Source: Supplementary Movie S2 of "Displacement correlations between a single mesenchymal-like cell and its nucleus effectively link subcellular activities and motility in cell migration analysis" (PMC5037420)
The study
The authors film single cultured mesenchymal-like cells together with their nuclei, and compare the displacement of the cell's centroid with that of its nucleus from one time point to the next, to ask what this relation can tell about how a cell migrates.

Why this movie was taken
It is one of four one-hour example movies, each of a single live NIH 3T3 mouse fibroblast, chosen from a set of 50 to illustrate different ways of moving. No drug treatment is described. The cell sits on a fibronectin-coated glass-bottom dish; it expresses red fluorescent protein (RFP), which shows the cell area, and its nucleus is stained with the live DNA dye Hoechst 33342. In the frames the cell body appears magenta and the nucleus green to white; this colour assignment is inferred, not stated. Single panel, 20× objective, one image per minute for one hour. The file has 211 frames, more than the recorded time points, so file frames are not one per minute. No clock or scale bar is visible in the frames supplied.

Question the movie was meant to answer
How do the cell's outline and position change over the hour, and how does the nucleus move relative to the cell?

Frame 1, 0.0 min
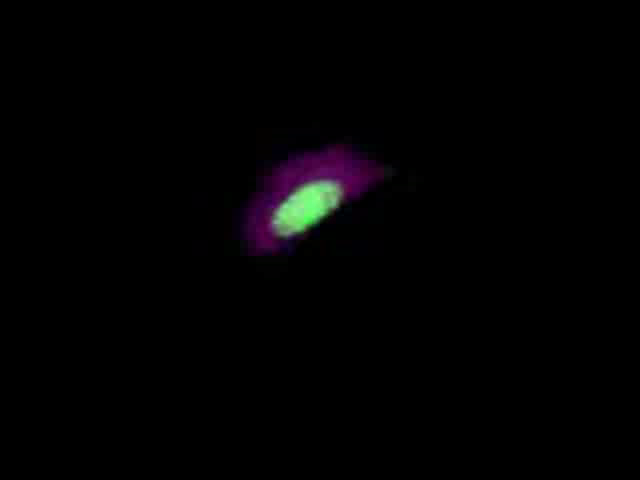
An NIH 3T3 fibroblast crawls by coupling three activities: actin polymerisation pushes out thin protrusions, integrins grip the fibronectin beneath them, and actomyosin contraction pulls the rest of the cell along. The nucleus, the largest and stiffest organelle, is tied to this machinery; in other fibroblast work, LINC complexes link its envelope to actin cables and microtubules, so it can be pulled, pushed or held back. Comparing the centroids of the RFP-filled cell and the Hoechst-stained nucleus therefore asks whether the two travel together or whether the cell reshapes around a lagging nucleus.

At the start the cell is spread and modestly elongated, and its smooth oval, interphase nucleus lies along the same axis, as expected if the cytoskeleton shapes both. The nucleus is strikingly off-centre: it sits against one long side with almost no RFP beyond it, while cytoplasm forms a crescent along the opposite side and extends past both nuclear ends, tapering at one. That asymmetry suggests a polarised cell, with the broad cytoplasmic side probably the front, but a single frame cannot show direction. Very thin lamella may also hold too little RFP to register, so the true edge could reach further, including beside the nucleus.

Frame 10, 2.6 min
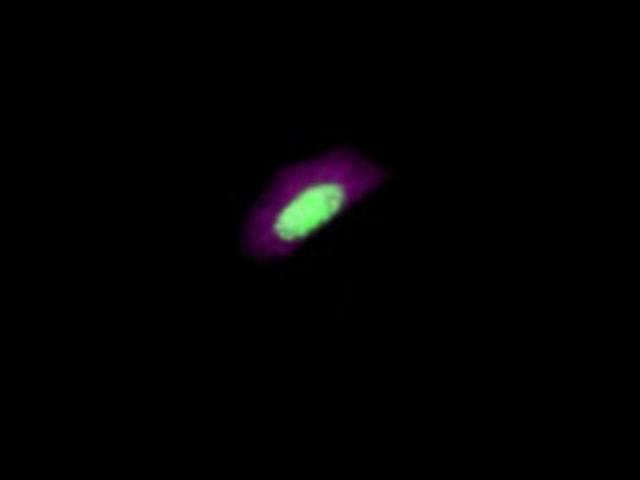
The fibroblast holds its shape and polarity almost unchanged, and nucleus and cell body move together as far as these frames can resolve. The nucleus keeps its oval form and orientation but shifts by only a small fraction of its length, toward the side it already hugs, mostly in the first minute or so. The cytoplasm shifts slightly the same way: the blunt end beyond the nucleus reaches a little further and looks rounder, while the broad crescent edge draws in a little. The tapered end stays in place, probably held by adhesions to fibronectin.

Such joint movement would fit a nucleus firmly coupled to the surrounding cytoskeleton, but a slight stage drift would also carry both together, and the coarse compression of the first frame blurs the starting edge. The crescent side has not advanced, so my earlier suggestion that it is the front gains no support; if anything, it weakens.

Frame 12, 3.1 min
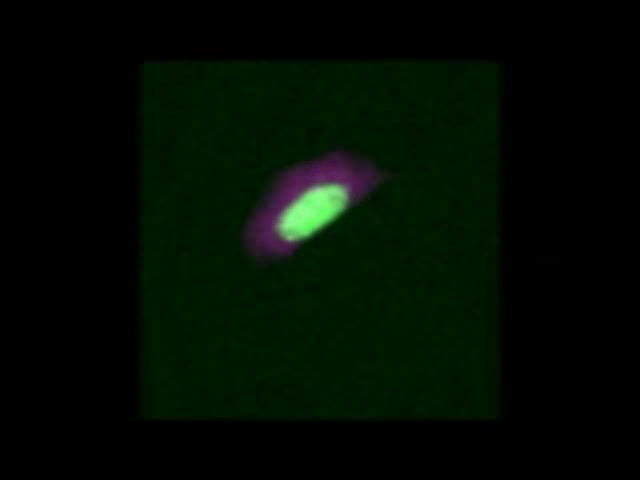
The fibroblast keeps its polarised shape while its nucleus creeps on by about 4% of its length, toward the tapered end as well as the flank it hugs, without turning or deforming. The cytoplasm follows less: the crescent edge draws in slightly, while the blunt end and the tapered tip stay near their earlier places. A nucleus carried within a gently contracting cell whose ends still grip would fit this.

The background rises only in the Hoechst image, and the RFP signal is essentially unchanged, so the cell looks duller without losing RFP, and the softer nuclear texture says nothing about chromatin. In another example movie of this study a similar Hoechst flash comes with a small, temporary offset of the nucleus from the RFP image. The nucleus's lead over its cytoplasm may therefore belong to the imaging rather than to the cell.

The crescent side has again failed to advance, which further weakens my first guess that it is the front; the direction of migration remains undecided.

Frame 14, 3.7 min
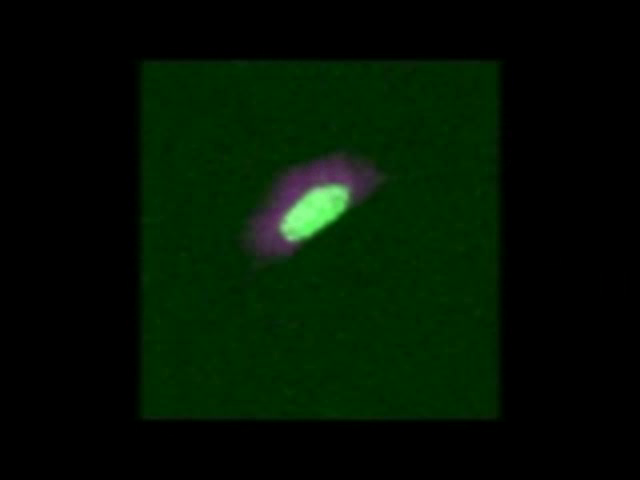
The fibroblast's nucleus takes another small step toward the tapered end, by roughly 2 to 3% of its length, while the RFP-filled outline barely changes around it. The nucleus neither turns nor deforms, and both cell ends and the crescent flank hold their positions to within what can be resolved. The flank looks hollowed near the blunt end, but that hollow comes mainly from the brighter Hoechst background around the faint cytoplasm, not from a measurable retreat of the RFP edge. Nothing here therefore shows actomyosin tension pulling the edge inward.

A nucleus that moves inside a still outline could be drawn along by perinuclear actin or microtubules. Because the step coincides with a flash in the Hoechst image alone, an offset between the two images is an equally good explanation.

A very faint RFP-positive wisp now extends beyond the blunt end. It could be a retraction fibre or a new thin protrusion, which would imply opposite directions of travel, and it is too dim to decide.

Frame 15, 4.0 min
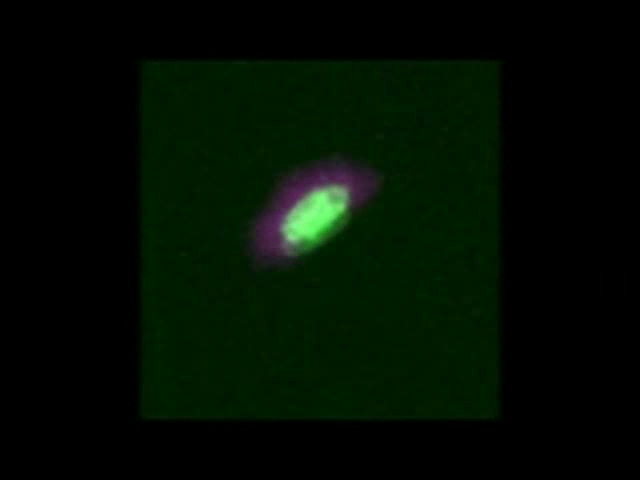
The fibroblast's nucleus and cytoplasm now seem to step together toward the flank the nucleus hugs, a more sideways move than the earlier creep toward the tapered end. A dimmer Hoechst band extends the nucleus past its former edge on that side by roughly a tenth to a seventh of its length, while the opposite nuclear edge barely moves. A stiff nucleus is unlikely to widen this much in about 20 seconds. The file holds more frames than were recorded, so this is more probably an incompletely updated image of a displaced nucleus, and neither the band nor the new dark patches can be read as swelling or chromatin change.

The RFP-filled crescent edge shifts the same way and the tapered tip draws in slightly. That fits tight coupling between nucleus and cell body. It would equally fit the whole cell being displaced in the image by a stage movement, especially as the Hoechst background is still disturbed. The faint wisp cannot be followed through this half-updated image, so its absence here does not show that it has withdrawn.

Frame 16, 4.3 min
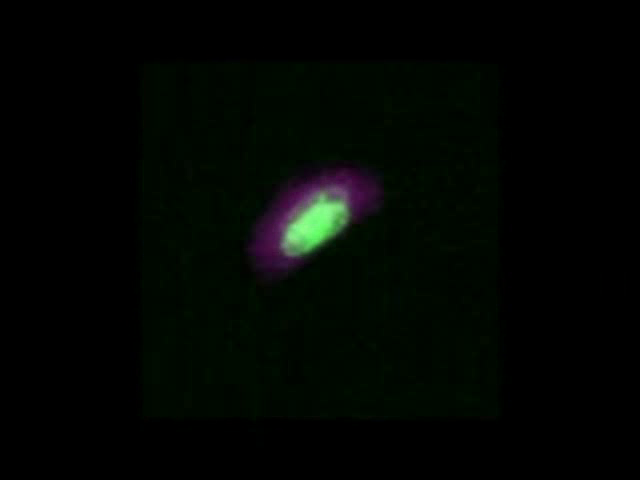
The fibroblast and its nucleus are displaced together, and the nucleus has plainly moved rather than swelled. The dim Hoechst band has filled in, while the opposite nuclear margin has dimmed to a faint rim, probably left over from the earlier position. The direction is oblique, toward both the flank the nucleus hugs and the blunt end. The crescent edge, the nucleus-side flank and both cell ends all go the same way, leaving the nucleus still strongly off-centre.

The shift since 3.7 min is already about a sixth of a nuclear length, probably around 3 µm if the nucleus is of typical size, in less than a minute. A fibroblast that crawls should extend its front and release its rear at different moments. Here every edge moves at once, including tips I had taken to be anchored to fibronectin. Displacement of the whole field, for example by the stage, is therefore the more likely explanation, and this step should not be counted as evidence that the nucleus is tightly coupled to the cytoskeleton or that the nuclear side is the front.

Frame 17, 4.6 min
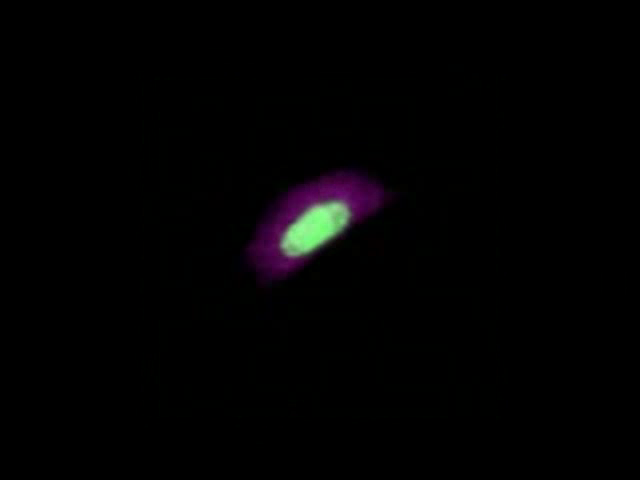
The fibroblast completes the joint displacement with a small remainder, and then shows the same cell in a new place. The faint rim on the crescent side has gone, and the nuclear outline is smooth again with the same tilt. Since 3.7 min, nucleus and cell outline have moved about a fifth of a nuclear length, perhaps 3 to 4 µm. A single shift of the whole image brings the old RFP outline almost exactly onto the new one, with no extension or retraction left over. That is about ten times the usual pace of this nucleus and coincides with the Hoechst background flash. A jump of the field is the likeliest cause, although no fixed object is visible to prove it.

Two small Hoechst-poor patches near the nuclear ends remain in this cleaner image. They may therefore be real, perhaps nucleoli, rather than only update artefacts as I suggested.

A faint RFP-positive point extends beyond the blunt end, matching the earlier wisp once the shift is allowed for, so that wisp is more likely a real thin process. It could be a young protrusion or a retraction fibre.

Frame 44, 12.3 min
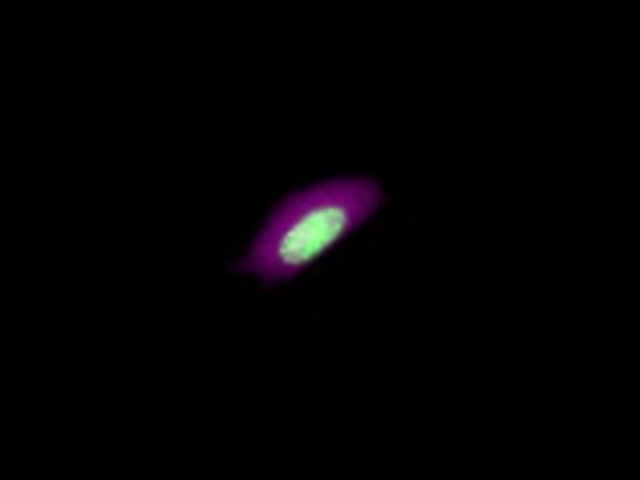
The fibroblast remodels both ends, and they exchange shapes while the nucleus creeps toward the end I have so far called blunt. On the crescent side of that end a faint, nearly detached RFP-positive spot appears at about 7 min, is joined to the body by a thin link by about 9 min, and its base fills out by the end. The small point beside it shortens. At the opposite, formerly pointed end the fine tip shortens and the margin rounds off. From here "tapered end" means the one with the new process, and "blunt end" the rounded one opposite.

The process appears almost at full length, and its tip then draws back slightly instead of advancing. It may be a thin, adherent extension that cytoplasm is now entering, although a retraction fibre remains possible.

The nucleus moves by nearly a tenth of its length without obvious deformation. About half of this comes in the first two minutes, when the whole cell shifts with it, so that part may still be drift. The slower remainder accompanies different behaviour at the two ends, and contraction from the newly blunt end is plausible. RFP brightens, with an abrupt part near 11.5 min that suggests a display or exposure change.

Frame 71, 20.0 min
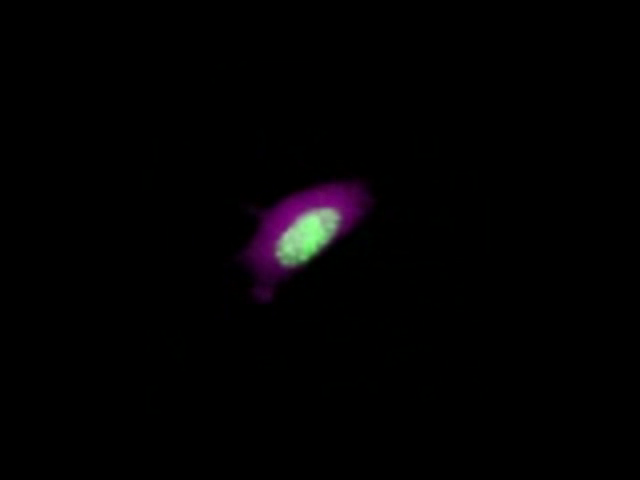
The fibroblast now shifts its activity toward the tapered end, which becomes the better candidate for the front. The blunt end draws back, mostly in the first few minutes, while a small RFP-positive knob appears beyond the tapered end at about 17 min and grows on a narrow neck. Local actin-driven protrusion probably makes it, though a pressure-driven bleb is possible; whether it spreads or collapses should help tell.

The nucleus waits, then shifts by roughly a twentieth of its length toward that end at about 18 min, close to the time the knob fills. Rear contraction and forward pull could both contribute, but one coincidence cannot separate them. Nuclear shape changes little.

The older process on the crescent side of this end shortens, with a broader base, so my idea that cytoplasm would fill it outward is weakened. A thin spike also emerges on the crescent flank, either a filopodium or a retraction fibre. The cell is therefore still testing several sites and is not yet committed to one front.

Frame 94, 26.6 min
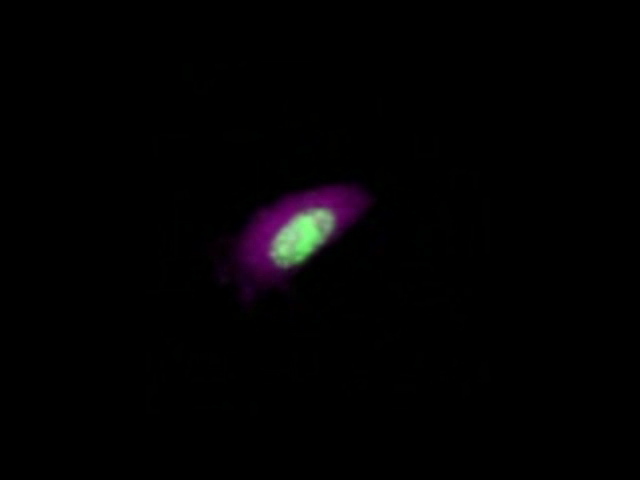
The fibroblast commits more clearly to the tapered end as its front, spreading a thin, irregular lamella there while its old blunt end becomes a narrowing tail. From about 21 min the RFP-positive knob broadens and dims instead of rounding up, and by 23 to 24 min faint lobes reach past its earlier limit, with fuller cytoplasm advancing behind them. Spreading into a thin sheet favours actin-driven protrusion over a bleb. The lobes then thin and shift, so the front probably has not gripped fibronectin firmly everywhere.

The opposite tip hardly moves, though its sides draw in to a point, as expected of a tail that contracts while still adherent. The nucleus creeps forward steadily by about 7% of its length, keeping its shape. Because it advances without visible withdrawal of the rear tip, forward pulling becomes more plausible, although contraction along the rear flanks could also push it.

The thin spike on the crescent flank disappears early, so the cell now tests fewer sites.

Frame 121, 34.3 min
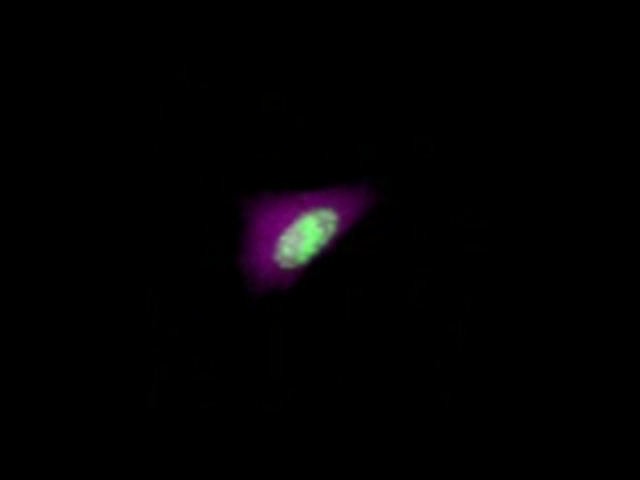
The fibroblast turns away from its single front and spreads a broad new corner on the crescent flank, beside the old front. The farthest RFP-positive lobes there fade by about 30 min, and the last spike shortens into a smoother edge, as expected of protrusions that did not grip firmly. From about 28 to 32 min the crescent flank pushes outward, probably by actin-driven spreading. The cell becomes triangular, and the edge from the new corner to the tail tip flattens, then bows slightly inward, suggesting tension between two adhesions. I therefore called the cell committed to the tapered end too early.

The nucleus stays near its forward position until about 30 min, then backs toward the tail by roughly 7% of its length, keeping its shape. The centre of the RFP-filled cell moves back by almost as much, and the tail tip reaches slightly farther the same way. Nucleus and cytoplasm are therefore still travelling largely together, even while the corner spreads elsewhere. Tail contraction cannot explain a move toward a tail that does not retract. Lost forward pull from the withdrawing lobes could, but a shared shift of this size may also include stage drift.

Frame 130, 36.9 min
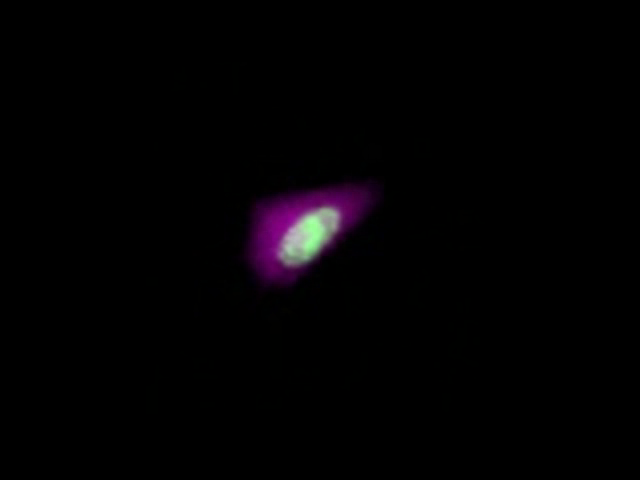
The fibroblast withdraws the broad corner it had just spread, along with its old front, so this protrusion also failed to become a stable leading edge. Until about 36.3 min the front margin draws inward by roughly 6 to 7% of a nuclear length while the tail tip hardly moves, so the cell really shortens from that side. Loss of adhesion with actomyosin contraction would do this. The corner also draws in and becomes more compact.

The nucleus continues toward the tail by roughly 4 to 5% of its length, without clear deformation or turning. Contraction at the withdrawing front may push or carry it.

In the last half minute the tail tip fills out and reaches farther, but the RFP brightens abruptly at the same time and its outline shifts tailward by more than the nucleus does. Thickening cytoplasm should brighten more gradually, so an exposure change or a small displacement of the RFP image probably contributes. The tail's apparent advance is therefore weak evidence that it is becoming a front again. It still shows no sign of the rear contraction I earlier expected there.

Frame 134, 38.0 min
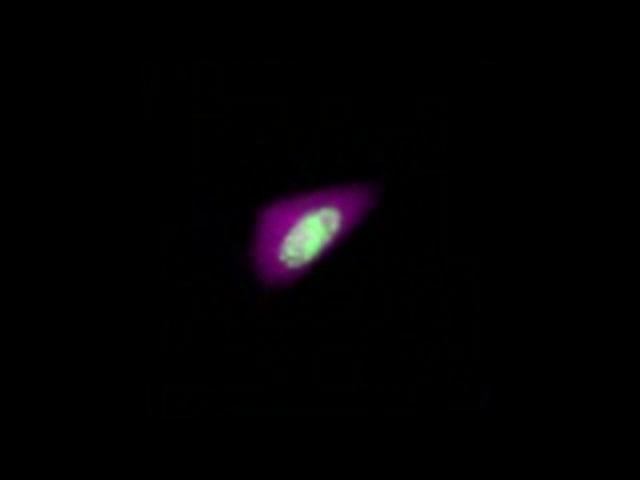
The fibroblast keeps withdrawing the failed corner on its crescent flank, but only slightly, and mostly in the first half of this interval. The corner's RFP-positive margin draws in and rounds off, and the edge running from it to the tail tip changes from nearly straight to gently convex. An edge stretched between two adhesions should stay straight or bow inward, so the corner has probably let go of fibronectin and its cortex is now contracting smoothly. Thin lamella becoming too faint to register could exaggerate the loss.

The tail tip neither advances nor clearly retracts, which gives no support to my suggestion that it is becoming a front again. For now the cell shortens without opening a visible new leading edge.

The nucleus shifts by at most about 2% of its length, close to the limit of what can be resolved, and keeps its shape and tilt. The corner moves several times farther, so this retraction alters the cell's outline, and probably its centroid, more than the position of its nucleus.

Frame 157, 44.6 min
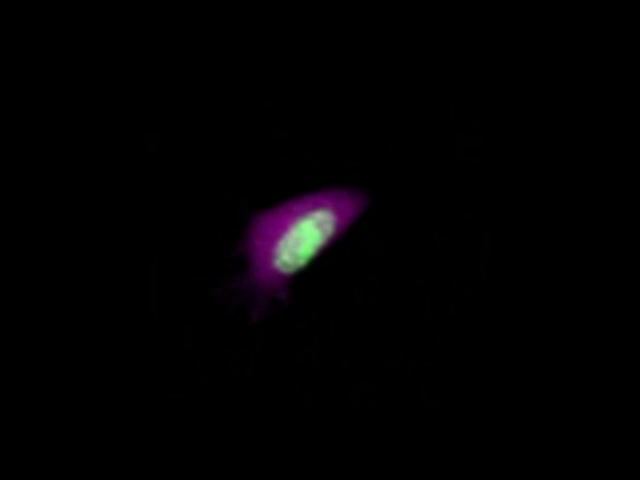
The fibroblast reopens its old front at the tapered end and withdraws the opposite tail tip, so its front-rear axis is re-established. A barely detectable point beyond the tapered end becomes a thin RFP-positive process by about 40 min and forks by 41 min. It then gains side lobes and spreads into a faint, ragged fan while its reach increases little. Branched actin assembly at several sites probably drives this. New lobes and filling between them argue against retraction fibres alone, though the fan is too dim to show how firmly it grips.

The tail tip starts to draw in before the fan broadens and keeps doing so throughout, by more than a tenth of a nuclear length in all. Front extension and rear withdrawal thus overlap, and neither can be named as the trigger. This overturns my suggestion that the tail was becoming a front.

The nucleus reverses, creeping frontward by nearly a tenth of its length without clear deformation or turning. Because the tail withdraws during the same minutes, a pull from the fan and a push from the contracting rear remain equally possible. Stage drift cannot explain the new fan.

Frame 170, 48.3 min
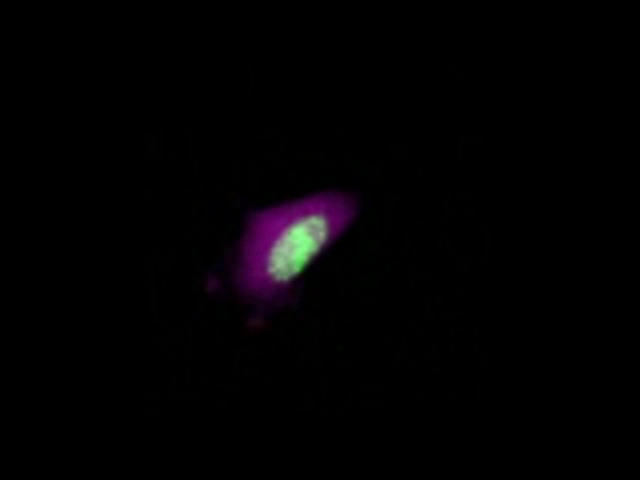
The fibroblast now moves forward as a whole, drawing its nucleus and rear toward protrusions whose tips stay almost where they were. Cytoplasm rich in RFP fills the base of the fan while two faint tip regions persist, ending as small, slightly brighter spots nearly cut off from the body. The links between them are probably too thin to register. Tips that hold their place while the body approaches are probably gripping fibronectin, so this front looks firmer than the earlier ones, although local thickening or ruffling could also brighten them.

The nucleus creeps steadily frontward by just over a tenth of its length, without clear turning, and the rear tip draws in by a similar distance. Their matched pace fits contraction across the cell body against a gripped front, but cannot separate pull from push. The nearly fixed tips argue against stage drift. The flank between the crescent corner and rear flattens, perhaps because it is again under tension.

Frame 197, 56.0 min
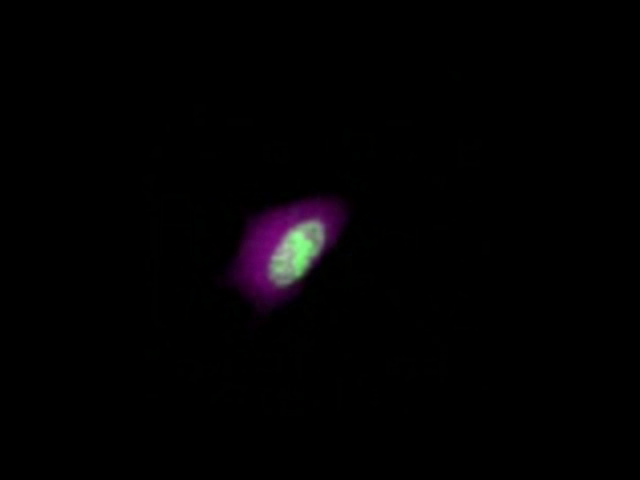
The fibroblast loses its new foothold: its two front processes hold at first, then thin and shorten while the rear keeps contracting. By about 52 min cytoplasm fills in behind the faint tips, joining at least one visibly to the body, which supports my reading of them as ends of thin attached processes. Both then fade and draw in to short points, so I judged this front firmer than it proved. Detachment or local actin loss could explain the withdrawal, although very thin remnants might still grip.

The nucleus creeps frontward by roughly 6% of its length, mostly before 52 min, then nearly stalls, while the rear tip keeps drawing in. Rear shortening alone therefore does not carry the nucleus; losing forward pull probably matters, though the match in timing is only suggestive. Cytoplasm behind the nucleus takes up the shortening, showing loose coupling again. The cell becomes more compact, and the crescent-to-rear flank rounds outward, as if tension has relaxed there.

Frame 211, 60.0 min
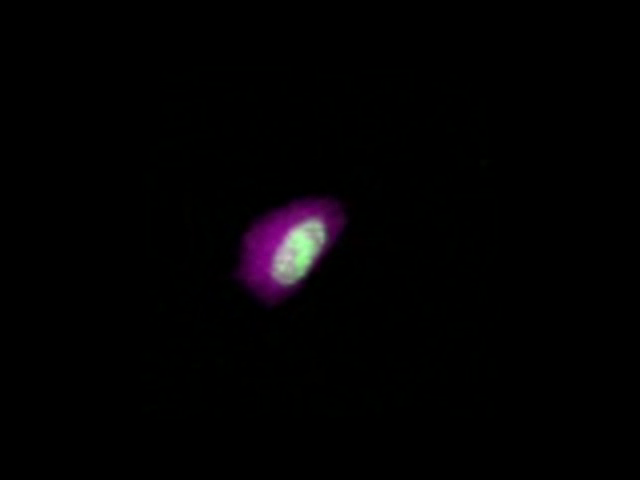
The fibroblast ends the hour by rounding up, with no new front replacing the two it has lost. Of the remaining front points, the one nearer the flank the nucleus hugs withdraws between about 56.6 and 57.4 min, while the other fades and shortens more slowly. The rear tip also draws in slightly and becomes blunter, so contraction from both ends, rather than stage drift, shapes the outline. RFP brightens in the cytoplasm and over the nucleus, as expected if a contracting cell thickens, although display changes could contribute.

The nucleus backs away from the failed front by roughly 3 to 4% of its length, mostly by 58 min, then stalls without clear turning or deformation. Its step roughly coincides with the faster point's withdrawal, which supports lost forward pull, but the shift is small. The front edge retracts farther than the nucleus moves. Here too, short-lived protrusions alter the cell's shape, and probably its centroid, more than they displace the stiff nucleus.

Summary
The fibroblast appears to move by trial and error: actin-driven protrusions probably reach out and test their grip, while contraction and detachment reshape the rest of the cell. Its largest step, at 3.7–4.6 min, is probably not crawling: every edge and the nucleus shift together by about a fifth of a nuclear length during a Hoechst background flash, so a jump of the field is likelier. The two ends then exchange shapes by about 12 min, the first blunt end becoming the tapered one. The newly blunt end draws back, and a knob at the tapered end (from about 17 min) spreads into a lamella by 23–24 min. That front fades, and a corner on the crescent flank spreads at 28–32 min and withdraws from about 35 min. The tapered end reopens as a fan at 40–44 min while the rear retracts, and body and nucleus advance until about 52 min. This front also fails, leaving a compact cell at 60 min. The nucleus keeps its oval form but turns gradually. Mostly matched movement alternates with slippage, as expected if adhesion and tension decide how strongly the nucleus is pulled or pushed.

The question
The movie answers this partly. The cell changes from an elongated crescent (0 min) to a knobbed form (20 min), a triangle (34–38 min) and a shorter, rounded body (60 min). Nucleus and cell centre end displaced the same way, obliquely between the tapered end and the flank the nucleus hugs, by roughly 0.6 and 0.7 nuclear lengths. Leaving out the joint jump, these fall to about 0.4 and 0.5. Within the cell, the nucleus slips backward: it begins slightly on the tapered-end side of the cell centre and finishes on the other side, a change of about 15% of its length that a shifting field cannot produce. They travel closely together at 44.6–48.3 min and also back up together at 30–34 min. They part most clearly after 52 min, when the rear keeps drawing in while the nucleus stalls. Mechanism and absolute distance remain uncertain because of faint lamellae, possible drift and no scale bar.

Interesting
The nucleus rotates by roughly 20° over the hour, but the cell's long axis turns only about 10°. By 38 min the nucleus has already turned about 10° while the cell axis is almost where it began; both then turn by about 10°. So the nucleus does not simply follow the outline. Internal actin or microtubule forces could turn it first. I am fairly sure of the turn, not its cause. Disrupting LINC complexes with dominant-negative KASH, while tracking both axes, would test it.

The nucleus hugs the same flank all hour, staying about an eighth of its length off-centre toward it, although the active front changes. A stable internal polarity, perhaps set by the centrosome or perinuclear actin, could hold it there. The persistence is clear, but a very thin lamella may lie beyond that flank. A membrane marker with centrosome and actin labels would help.

Successive protrusions fail, and small nuclear reversals roughly accompany the losses at about 30 and 57 min. Weak adhesion may withdraw a forward pull. I am only moderately confident, from one cell, and the cell centre shares both reversals. Paxillin imaging, varied fibronectin density and laser cutting of front or rear, with fixed beads to measure drift, could separate pull from push.

